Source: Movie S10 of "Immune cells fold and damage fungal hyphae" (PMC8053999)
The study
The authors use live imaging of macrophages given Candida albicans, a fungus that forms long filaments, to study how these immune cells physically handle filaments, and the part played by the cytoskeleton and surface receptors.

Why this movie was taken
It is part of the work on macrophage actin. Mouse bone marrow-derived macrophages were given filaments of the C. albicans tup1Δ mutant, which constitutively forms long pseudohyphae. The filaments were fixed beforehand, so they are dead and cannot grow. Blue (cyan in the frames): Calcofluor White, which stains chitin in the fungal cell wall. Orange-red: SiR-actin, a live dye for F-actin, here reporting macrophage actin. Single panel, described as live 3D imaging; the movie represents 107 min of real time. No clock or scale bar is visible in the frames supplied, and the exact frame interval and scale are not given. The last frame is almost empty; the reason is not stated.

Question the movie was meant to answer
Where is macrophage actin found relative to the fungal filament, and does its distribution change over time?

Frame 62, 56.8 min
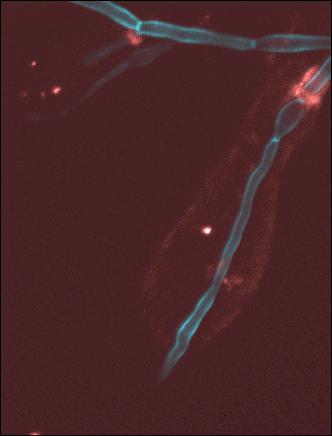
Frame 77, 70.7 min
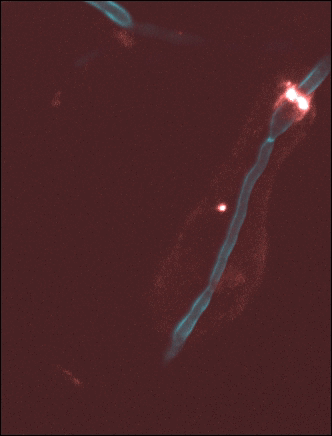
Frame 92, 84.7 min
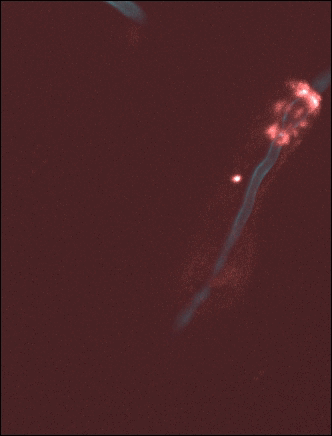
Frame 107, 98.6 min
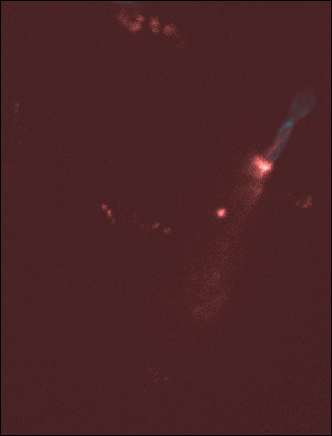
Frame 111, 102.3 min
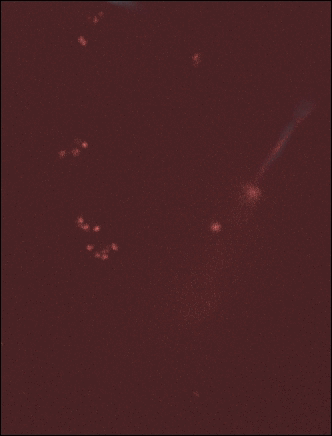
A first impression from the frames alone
A single dense ring breaks up into transverse hoops, then into discrete puncta studding the swollen cell. Seen: one saturated two-lobed ring at the septum (70.7 min) spreads over the first branch cell and resolves into several stacked arcs (about 78-79 min). By 81.9 min the swollen cell is decorated by separate, fairly regularly spaced actin spots, still present at 88.4 min. Inference: the macrophage may switch from one contractile collar to an array of podosome-like or 'actin teeth' contacts. Such structures are known from phagocytosis of other targets, but the background predicts neither hoops nor puncta here. The puncta appear on the bulging cell and the hoops on the cylindrical one, so target shape may select the actin architecture. Alternatives are an actin flash on enclosed membrane, or a fragmenting cup edge.

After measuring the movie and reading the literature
Macrophage actin collar gives way to spots
In one macrophage gripping a dead fungal filament, the bright actin collar spread into stacked hoops, and then a separate actin coat appeared on the neighbouring swollen fungal cell and turned spotty, a sequence made of ring and spot structures that the authors already report and link to podosomes.

What could not be tested comes first. This is one event, in one macrophage on one filament. The movie carries no adhesion, myosin or outside-only label, so neither podosome identity nor an open versus sealed cup can be decided. The one other actin movie does not show the same order.

What is seen: the macrophage holds a dead Candida branch with a bright actin collar at a septum. At frames 74-78 it is a single ring, two-lobed edge-on and closed face-on, and saturated, so finer structure could be hidden. It spreads over the branch cell and by frames 83-86 shows three bands. The first reader was right about this.

The reader's next step needs changing. The spots do not come from the hoops. Actin rises separately round the swollen cell, from 15 to 78 grey levels over frames 85-88, while bands persist on the branch cell and fade. Strong spots there go from none at frames 85-86 to four at 87 and seven at 88. Later the actin gathers at the next neck and moves down the thin cell as the view dims.

Several measurements limit this. Outline roughness hardly changes at frames 86-88, so I cannot claim a smooth sheath that then beads. With a fair control, 50 of 74 spots link to the next frame, against 31-35 for mirrored or rotated images, and three steps nearly tie. Spots are real contrast, but long lifetimes and regular spacing are not shown. No second round was seen on the thin cell.

In movie S11, a different cell line on live fungus, the same elements occur, but spots come first, fuse into a rosette and sleeve, and beads appear later. Beads on a straight sleeve there, and spots on straight hyphae in Fig. 4A, speak against target shape choosing the architecture.

The podosome-like idea is the authors' own. They cite this movie for dynamic rings at septa, name rings and punctate structures in Fig. 2, and show VASP, talin, paxillin and vinculin around such phagosomes, with blank antibody controls. Fig. S3 reports that Dectin-1 did not appear to colocalise with talin or paxillin. Bead studies describe actin teeth and a ring that follows them; a hyphal study found stable cuffs.

What is left as new is the order collar, hoops, separate spotty coat, collar, in 1 of 2 actin movies. It is a new case of a known kind, of modest interest.

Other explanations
1. Actin burst or flash on already enclosed membrane, about 30% (overlaps, since podosome-like actin on closed phagosomes is cited in PMC8585483). For: the coat rises all round the swollen cell in 1-3 frames. Against: it borders an existing collar and later becomes a moving collar. Not testable without an outside-only label.
2. One folded or ruffled sheet seen in projection, about 18%, raised after a check. For: the rotated control links 35 of 74 against 50. Against: isolated spots over the cell face; sharp contrast rise at 87-88.
3. Focus drift uncovering older spots, about 8%. For: wall fading. Against: the wall is clear at 85-86 with no spots above threshold and zone actin rises five-fold.
4. Target shape chooses hoops or spots, about 7%. For: S10 only. Against: spots on straight hyphae in Fig. 4A and beads along a sleeve in S11.
5. Saturation hides structure in the early ring: hoops may pre-exist unseen; it cannot create the unsaturated spots. SiR-actin effects on actin untested here.

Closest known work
Nearest: PMC8053999 (source, opened): rings, spots and podosome proteins on the same kind of target. Left as new: only the time order in one movie.
PMC13142426 (opened, passages; 2026 preprint): IgG beads, RAW cells; basal podosomes, teeth, ring or rosette, cap. Same elements; S10 shows ring to spots as well, on a filament.
PMC8585483 (opened, passages): about 10 teeth per cup, about 1 um, most moving forward with the cup.
PMC5897098 (opened, passages): CR3-dependent actin cuff on C. albicans hyphae, stable at least 90 min without contracting; in S10 the collar moves.
PMC3694848 (opened, passages): cylindrical cuffs on hyphae with F-actin; no spot sequence found.
PMC10581180 (opened, passages): actin rings with Arp2 and Cx43; no spot sequence found.
PMC9329332 (abstract only): podosome arrays in frustrated phagocytosis.

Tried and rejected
- Spots as fragments of the hoops: not supported; the coat rises on the swollen cell while bands persist.
- Shape choosing architecture: contradicted by checks.
- Repeated cycle: not seen on the thin cell; peaks fall from 6 to 2 with a fading collar, frames 100-111.
- Smooth sheath that then beads: not supported by outline roughness.
- Strong spot persistence from a check: weakened by a fair control.
- Septum tracking failed after frame 87. The a check window is fixed while the cell drifts slightly; its frame 84 count includes passing debris (visible).
- Absolute sizes: no scale bar. S6: no actin.

